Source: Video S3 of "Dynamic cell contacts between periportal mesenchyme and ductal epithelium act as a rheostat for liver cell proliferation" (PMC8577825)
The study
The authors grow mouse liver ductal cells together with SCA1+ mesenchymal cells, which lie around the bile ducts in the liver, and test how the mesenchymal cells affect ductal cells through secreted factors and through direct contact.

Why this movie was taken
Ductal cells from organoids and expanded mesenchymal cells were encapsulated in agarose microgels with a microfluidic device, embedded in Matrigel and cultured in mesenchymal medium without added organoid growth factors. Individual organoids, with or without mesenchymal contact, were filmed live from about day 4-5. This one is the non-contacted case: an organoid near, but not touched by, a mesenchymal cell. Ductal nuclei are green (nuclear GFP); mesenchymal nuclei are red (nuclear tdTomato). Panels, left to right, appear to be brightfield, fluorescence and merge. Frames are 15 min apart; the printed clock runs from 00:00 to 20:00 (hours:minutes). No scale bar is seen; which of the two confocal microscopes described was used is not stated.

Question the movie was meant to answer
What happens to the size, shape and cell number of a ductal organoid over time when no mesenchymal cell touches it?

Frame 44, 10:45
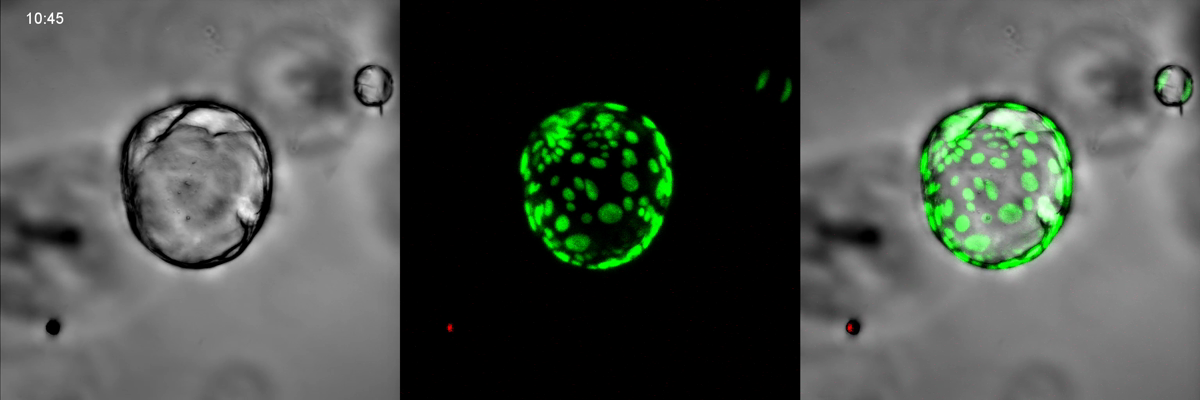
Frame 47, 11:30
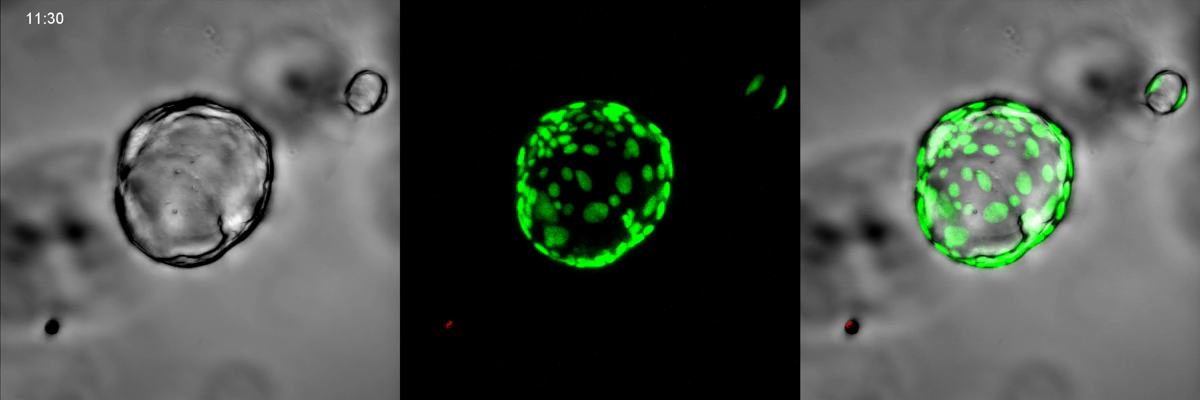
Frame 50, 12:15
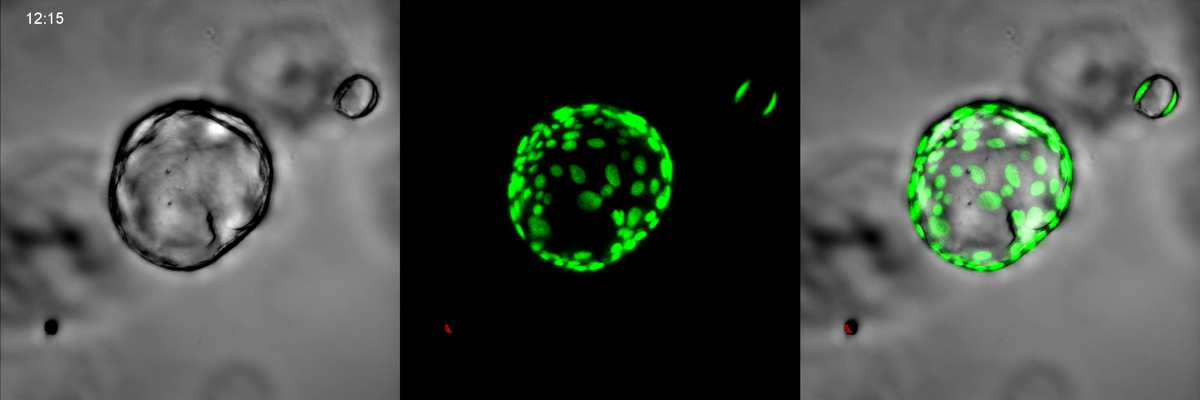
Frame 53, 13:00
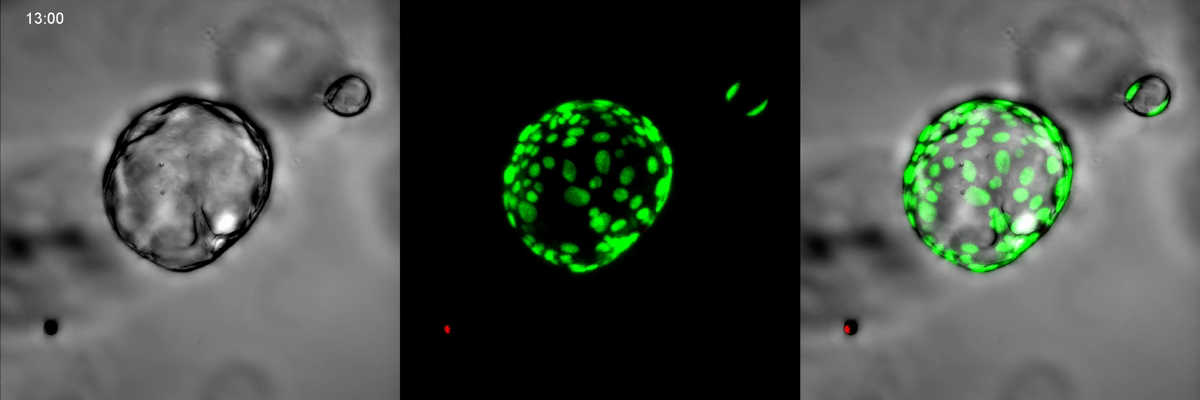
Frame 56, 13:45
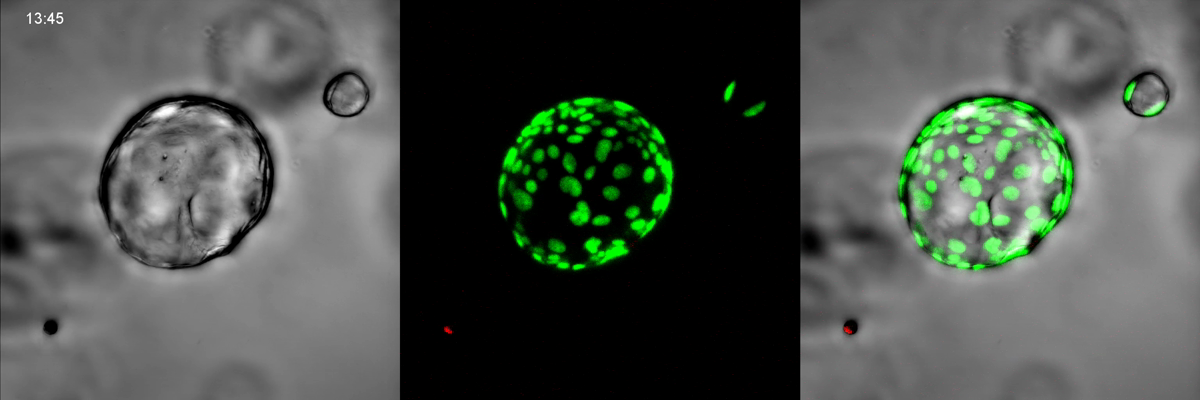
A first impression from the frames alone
Folds and nuclear jams form in an expanding cyst, and one travels with the turning wall. Frames: nuclei press together on the upper flank by 10:45 and separate by 11:15. On the lower flank a crease lengthens inward from about 11:15, nuclei clump beside it, and the crease moves with the sheet at 13:30-13:45. It doubles around 14:15-14:30, then shrinks to a stub by 15:15, and the crowded nuclei spread by 15:45-16:00. The outline grows over most of this span. Knowledge: lumen pressure tends to smooth an epithelial wall, and low pressure with fast proliferation favours complex lumens in pancreatic organoids. Inference: the fold is more likely buckling from local cell crowding or actomyosin contraction than collapse. Because it travels, its cause is probably in the cells rather than at a fixed obstacle in the gel.

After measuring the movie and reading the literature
A fold rides the turning organoid wall
In one film, a growing, slowly turning hollow ball of liver duct cells developed an inward line that looks like a wall fold, carried it along with the turning wall for about five hours, and lost it again while the ball grew.

What could not be tested comes first: the movie has no membrane marker and no z-stack, so a bent sheet cannot be separated from a ridge of piled-up cells, and no cause was tested. Everything below concerns one crease in one organoid.

The cyst is a hollow shell of ductal nuclei turning clockwise on screen by about 3 degrees per frame while its outline area grows 2.3-fold. At 10:30-10:45 a dark line appears, rooted in the right wall. It reaches deeper into the lumen, opens into a V holding nuclei by 12:45-13:00, becomes two lines, and is a stub by about 15:15. It starts and doubles earlier than the first reader said.

The strongest result is its motion. Measured without merging its arms, the main line turns 2.98 degrees per frame (95% interval 2.68-3.33, 19 frames), against 3.24 for the rim; nearby mid-radius nuclei turn 3.57 (2.82-4.14). It is not fixed in the gel. Nuclei nearer the centre moved faster, 5.60, with a wide interval, so rotation is not rigid, and a variance test on bright-field darkness showed no preference.

Nuclei crowd beside the line in 3 of 13 sampled frames (52-56), not at its birth. Crowding as the initial cause is therefore unsupported.

Collapse does not sustain the fold: area rises 19.5% from frame 44 to 60. Yet the film's largest three-frame shrinkage, 1.55%, coincides with onset. It is within trend scatter, so a brief deflation as trigger remains open.

I first read the earlier outline dent as a wall-bound forerunner of four to five hours. A direct test did not uphold that. At frames 25-33 the dent stayed still in the lab by the GFP outline, and bright field could not decide; only at frames 33-43 did it move with the wall in both outlines; later it could not be followed to the crease. An outside contact may have started it; agarose remnants can persist in this system.

The travelling fold recurs in 0 of 2 other live movies. The one other growing non-contacted cyst, in Video S2, has internal partitions of a different form, and the contacted organoid in mmc8 has inner lines from its first frame.

The source paper uses the movie to show growth. Figures 5, 6 and S5 and the passages read do not describe folding or rotation. The nearest opened paper, PMC7903752, reports rotation and size oscillation in related organoids. What remains new is one transient fold-like line riding the turning, expanding wall: a modest new case of known epithelial wrinkling.

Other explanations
1. Brief deflation as trigger. For: largest 3-frame area fall coincides with onset; sudden size drops are known in related organoids. Against: fall lies within trend scatter; 1 event only. About 30% as trigger, under 10% as what sustains the fold.
2. Fixed obstacle or agarose remnant as trigger. For: in the GFP outline the earlier right-side dent stayed still in the lab at f25-33 (-0.31 deg/frame, CI -2.25 to 1.46, while the wall turned 2.83); inner dark marks recur near 20-30 deg in the lab frame; agarose beads can persist. Against: the bright-field outline for the same frames is uninformative (0.08, CI -4.08 to 5.05), both outlines move with the wall at f33-43 (3.53 and 3.57 v 3.1), and the crease itself moves. About 30% as initiator (raised from 15%), under 5% as sustaining cause.
3. Luminal debris or optical edge. Against: rim-rooted, nuclei between arms, flat or indented outline at base. For: the line detaches visually from the rim by f54-60. About 12%.
4. Projection or tilted rotation makes apparent crowding. For: angular speed differs by radius and sector. About 25% for the upper jam.
5. Leftover partition from fusion. No fusion of two cysts seen in this movie. About 5-10%.

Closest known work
Nearest opened: PMC7903752 (passages): light-sheet of pancreas and cholangiocarcinoma organoids with uniform monolayer rotation, size oscillation with sudden collapse, and fusion. Same: rotation, hollow growing monolayer. Left as new: a line or fold that appears, rides the rotation and is lost during net growth; not in the passages read.
PMC12807866 (passages): low pressure and high proliferation give complex lumens; cites apical invaginations in ZO-1/2-deficient MDCK cysts. Differs: lasting shapes.
PMC8460836 (passages): MDCK lumen shape need not be set by pressure; cites Trushko et al. 2020 on buckling of an epithelium growing under spherical confinement, close by title, not opened.
PMC10039078 (passages): rotating mammary spheroids with uneven velocity; density waves in the compressible model only. No fold in the passages.
PMC10251150 (passages): protocol of this system; agarose can persist or disintegrate.
PMC9187723 (abstract only): propagating furrow in the fly embryo.

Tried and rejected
A 4-5 h wall-bound precursor dent: tested in a check and not upheld; only f33-43 co-moves. Lab-fixed obstacle sustaining the crease: rejected by the crease's motion; as initiator it stays open. Crowding before the crease: not found. Bright-field-darkness variance test: no preference for wall coordinates. Whole-outline solidity does not register the fold (about 0.975-0.98), as expected for an inner line, so that measure is not evidence of absence. Per-frame flattest point: too noisy, and its f44-62 drift fit failed. Hand-merged crease angles in a check (3.5 deg/frame) replaced by unmerged ridge angles. No splice seen; rim correlation between frames was 0.78-0.91. Contacted movie mmc8 as a clean negative: not usable.

